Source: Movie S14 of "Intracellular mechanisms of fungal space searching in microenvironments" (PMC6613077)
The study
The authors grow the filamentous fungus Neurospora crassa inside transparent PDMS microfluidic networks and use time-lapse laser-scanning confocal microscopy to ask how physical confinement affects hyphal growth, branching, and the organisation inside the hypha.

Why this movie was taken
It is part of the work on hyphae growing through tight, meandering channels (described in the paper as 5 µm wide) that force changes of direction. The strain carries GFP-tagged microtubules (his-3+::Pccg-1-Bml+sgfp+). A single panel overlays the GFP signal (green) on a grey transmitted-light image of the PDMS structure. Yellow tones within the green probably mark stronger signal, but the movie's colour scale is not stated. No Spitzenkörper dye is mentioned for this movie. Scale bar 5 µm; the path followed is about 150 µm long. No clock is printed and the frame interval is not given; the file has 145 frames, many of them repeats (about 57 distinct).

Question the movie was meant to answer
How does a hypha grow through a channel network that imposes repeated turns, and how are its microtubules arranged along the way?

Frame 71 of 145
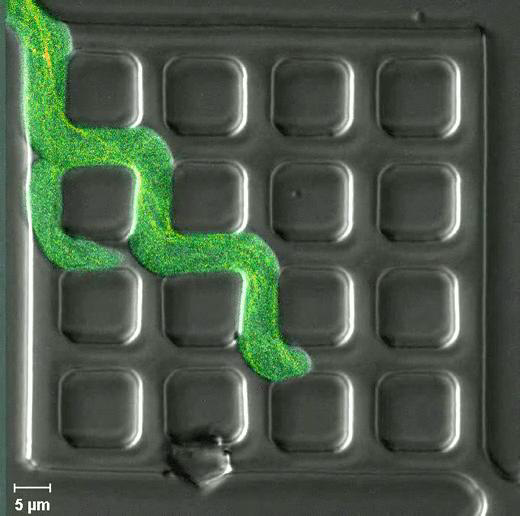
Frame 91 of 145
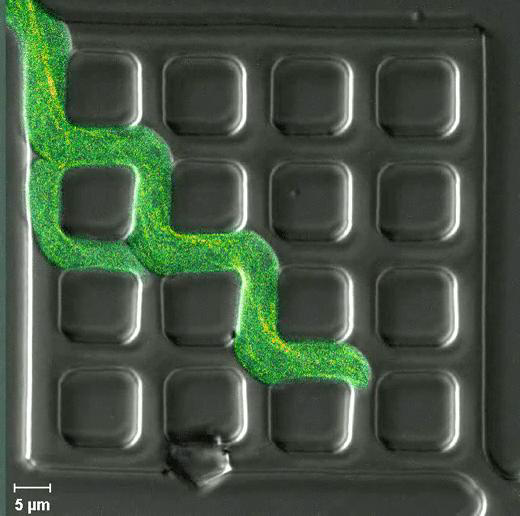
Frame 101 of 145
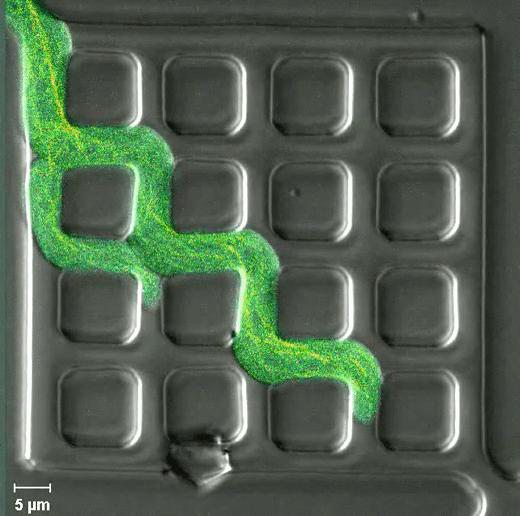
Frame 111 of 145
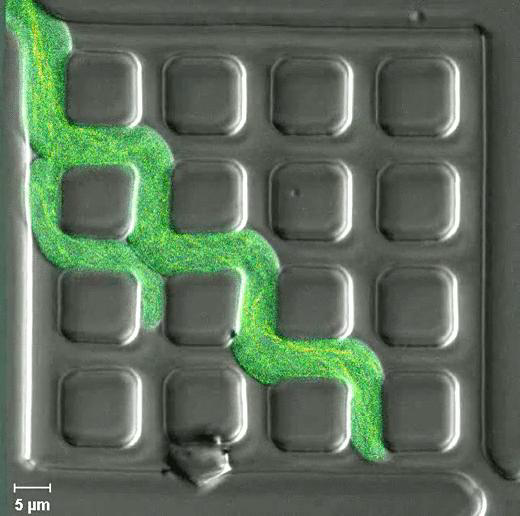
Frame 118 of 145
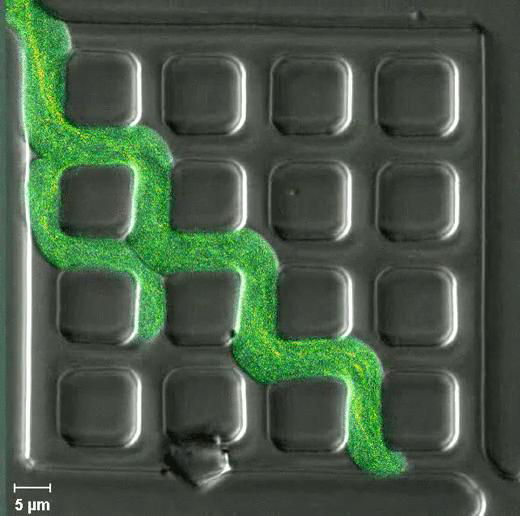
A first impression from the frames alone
Bright microtubule bundles may travel tipward through the bends at about the speed of tip growth, rather than forming and dissolving in place. The notes read bundles that form, fade and reappear as local remodelling. Viewed in order, the brightest signal at the entry lies at the chamber mouth around frames 57-65, farther down the entry passage at 71-74, near the first bend by 91-98, and just past it by 106. A second bright stretch sits at the inner corner of the fifth bend at 91-94, in the passage beyond at 98-101, and closer to the sixth bend at 106-110. By eye, both shifts are similar to the leader's advance over the same frames. From other work on Neurospora, the microtubule array is known to advance with the growing cytoplasm. I infer that a semi-rigid array is carried forward in bulk and sweeps past successive inner corners. One bundle would then look like several transient short-cut bundles, and little local assembly would be needed. Bundle identity between frames is not proven, focus may contribute, and some bundles (frames 111-118 at the entry) reappear upstream.

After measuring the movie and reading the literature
Microtubule pattern drifts tipward through channel bends
In one fungal thread growing through a zig-zag channel, the glowing microtubule pattern shifts toward the tip in six of seven stretches, at tip speed in some and slower in others, most simply because the cell contents move forward as the thread grows.

The deciding test for transport of the same polymer, a bleached or converted mark, is absent from these movies. What can be tested is whether the pattern shifts, how fast, and whether other contents shift with it.

It shifts. After removing repeats and drift, the straightened hypha gives a kymograph of oblique tipward streaks. In 6 of 7 stretches of this one hypha the speed is forward with an interval excluding zero; the seventh is undetermined. Unshifted correlation is gone by three frames while forward-shifted correlation persists. Shuffled frames lose the coherence and synthetic textures are read correctly.

The speed claim is narrower than first written. Pooled speed is 7.5 px per frame (7.0-8.5) against 9.0 for the tip. Tip speed fits 4 of 7 stretches and is excluded as too fast in 2. The brightest signal is slower still, 3.5-9.0, and the last 200 px behind the tip move at 2.5-5.5. The entry passage matches the tip; the fourth-to-sixth-bend stretch is slower. Of ten seeded ridges, six travelled, two stayed and two went backward, and ridge tracing had a forward bias in shuffled frames too.

The cause is inferred. In both movies where transmitted-light texture could be measured, it moved at the same speed as the tubulin pattern: S15, apparently the same hypha later, and S3, another hypha on open agar. That fits forward bulk movement of the cytoplasm as the tube lengthens, and shows bends are not required. Against a uniform flow stand the slower stretches, the slow region near the tip, the loss of more than half the forward correlation within four frames, and S10, where no direction could be measured. In S3 the static background dominates unless removed. Some local turnover, pinning or focus change must be mixed in, so 'little local assembly' is unsupported.

Inner-corner excess persists at 7 of 8 bends (1.07-1.30; 0.99 at the first bend). A standing preference with material passing through fits both results, but bundles could not be followed individually from corner to corner.

The source paper shows corner cutting in a single plane and in time averages; the passages I read report no travel. Fig. S33 was read only as a legend. The nearest paper I opened, on MTB-3, already refers to cytoplasmic bulk flow in Neurospora. What is left as new is its measurement in the tubulin pattern through forced bends, in one hypha: a new case of a known kind.

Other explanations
1) Local formation and loss at fixed corners. For: slow or static signal at s=335-430, still ridges at the fifth bend, inner-corner excess at 7 of 8 bends. Against as the whole account: unshifted correlation gone by lag 3 while forward correlation lasts. About 15% as the main cause; likely a real component. 2) Plus-end growth or motor sliding without cytoplasm flow. For: plus-end comets move mainly tipward and S3 pattern exceeds tip speed. Against: comets are about four times faster than elongation; granules move with the pattern in S3 and S15. About 8%; not tested directly. 3) Artefact (repeats, drift, compression, focus). Repeats and drift removed, shuffled and synthetic controls behave; single-plane focus change cannot be ruled out for individual bundles. About 2%.

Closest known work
Nearest opened: PMC3741187 (passages), N. crassa MTB-3: refers to cytoplasmic bulk flow along the growth axis, with comets about four times faster than elongation. Same organism and flow; differs in open growth and plus-ends rather than bundles in bends. Left as new: only the measured shift of the tubulin pattern through forced bends, in one hypha. Not openable: PMC2794216 (Ramos-García 2009, title 'Cytoplasmic bulk flow propels nuclei in mature hyphae of Neurospora crassa') and Mouriño-Pérez 2006 on tubulin-GFP in growing hyphae (cited in PMC5133687, passages opened); the latter may already say the array advances. PMC2694278 opened: streaming through septa. PMC8092280 listed only, not opened.

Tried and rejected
Side-branch kymograph: tip detection caught the neighbouring hypha, inconclusive. Compact bright spot, files 126-141, as a marker: s=164 to 194 px with gaps, possibly two spots, slower than the tip, not used. Unsmoothed ridge tracing: 6 of 10 forward, shuffled order also forward-biased, secondary only. Short-lag correlation by stretch gave lower speeds (about 3-7 px/frame at lag 1), as expected if a static part or blur is mixed in. First S15/S10/S3 pass included the tip edge and misread the S15 tip; redone on interior stretches. Blue channel in S14 too weak as a tracer.

